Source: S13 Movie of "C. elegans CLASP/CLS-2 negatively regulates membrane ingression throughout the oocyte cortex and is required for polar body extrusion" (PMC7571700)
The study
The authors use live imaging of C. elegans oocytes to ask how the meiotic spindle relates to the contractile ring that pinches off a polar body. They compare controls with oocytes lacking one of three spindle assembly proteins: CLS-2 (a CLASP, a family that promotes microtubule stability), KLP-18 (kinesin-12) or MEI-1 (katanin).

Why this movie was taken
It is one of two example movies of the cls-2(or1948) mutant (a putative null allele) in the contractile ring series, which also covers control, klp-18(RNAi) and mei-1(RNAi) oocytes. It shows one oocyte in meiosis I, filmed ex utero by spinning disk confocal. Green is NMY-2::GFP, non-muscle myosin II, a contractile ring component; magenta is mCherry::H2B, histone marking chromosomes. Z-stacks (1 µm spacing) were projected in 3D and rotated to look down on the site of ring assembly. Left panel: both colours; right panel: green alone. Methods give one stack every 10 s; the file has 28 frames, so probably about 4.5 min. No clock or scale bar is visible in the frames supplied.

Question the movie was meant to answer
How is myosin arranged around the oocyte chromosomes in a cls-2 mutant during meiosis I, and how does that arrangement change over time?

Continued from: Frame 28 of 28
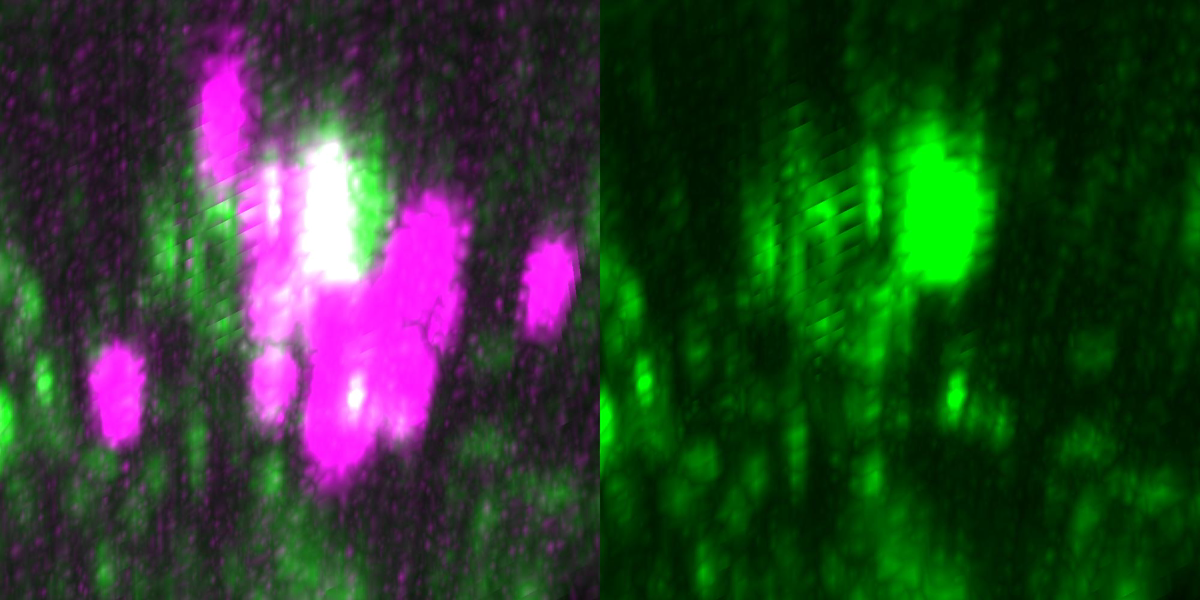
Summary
A C. elegans oocyte discards chromosomes in a polar body by contracting cortical actomyosin, normally as a ring over a cortically anchored spindle. Assuming 10 s per frame, this cls-2 oocyte begins with scattered NMY-2 patches around one large H2B mass and several outlying chromosomes. By about 80 s (frame 9) it has concentrated myosin into tight masses at two opposite ends of the main chromatin, probably by contraction and recruitment, leaving the other two sides nearly bare. By 120 s (frame 13) a thin NMY-2 strand links the ends. By about 160 s the strand and one end have largely faded, while myosin at the other end compacts. A separate patch flares beyond it for about 10 s (frame 18). Strong myosin returns opposite at about 210 s (frame 22) but weakens over the next 50 s. By 260-270 s the persistent focus has enlarged into one solid mass and the main chromatin beside it splits unevenly. The farthest outliers are never gathered in, consistent with weak spindle linkage. Polar body formation is not seen.

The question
The movie answers partly. In this oocyte, myosin is arranged as discontinuous patches bracketing the chromosomes on two sides (frames 1-9), not as an open ring encircling them. It then forms a line-like link across the main mass (frames 11-15), loses one end (frame 17), regains it transiently (frames 22-27) and finishes as one mass in a cleft between chromatin lobes (frame 28). In both control movies of the same series, S11 and S12, myosin instead encircles the chromosomes, the opening narrows, and a solid mass ends between two chromosome sets. Later work on cls-2 mutants likewise found rings absent or unstable, with NMY-2 merging into one or a few bright foci (PMC10569601). Those nulls also have unusually deep membrane ingressions across the oocyte, so altered cortical mechanics, not only a failed spindle, could destabilise the ring, and the strand could be a furrow seen from above. A very narrow or collapsed ring cannot be excluded, because depth resolution is poor in the rotated projection. One mutant oocyte cannot show how often this occurs or which role of CLS-2 is responsible.

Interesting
1. The initially weaker myosin end persists, while the richer end fades. That decline starts by about 80 s, before the strand is complete, and from 90 s the richer end is partly cut off by the field's edge. The ends may compete for myosin through cortical flow. Confidence in the switch is high, but in competition low, since turnover or loss from the imaged volume could look similar. Photoconverting myosin at one end, or cutting the strand with a laser, would test transfer.

2. Strong myosin accumulates beside the large chromatin mass, but the outermost chromosomes attract no comparable lasting patch. Recruitment may depend on chromatin amount, distance from the cortex or attached microtubules. Control S12 also contains one small outlying H2B body, so not every outlier need be an ungathered chromosome. Confidence is moderate for the pattern and low for the cause. Imaging a RhoA activity reporter, tubulin and a membrane marker together would help.

3. Chromatin splits over about 40 s, as the myosin mass enlarges. Cortical contraction may wedge chromosomes apart, or the mass may spread and rotate into view; true anaphase separation is less likely, since it fails in these nulls. Confidence in the splitting is moderate, given possible rotation, and in wedging low. Acutely inactivating temperature-sensitive NMY-2, with spindle and anaphase markers, would distinguish these.

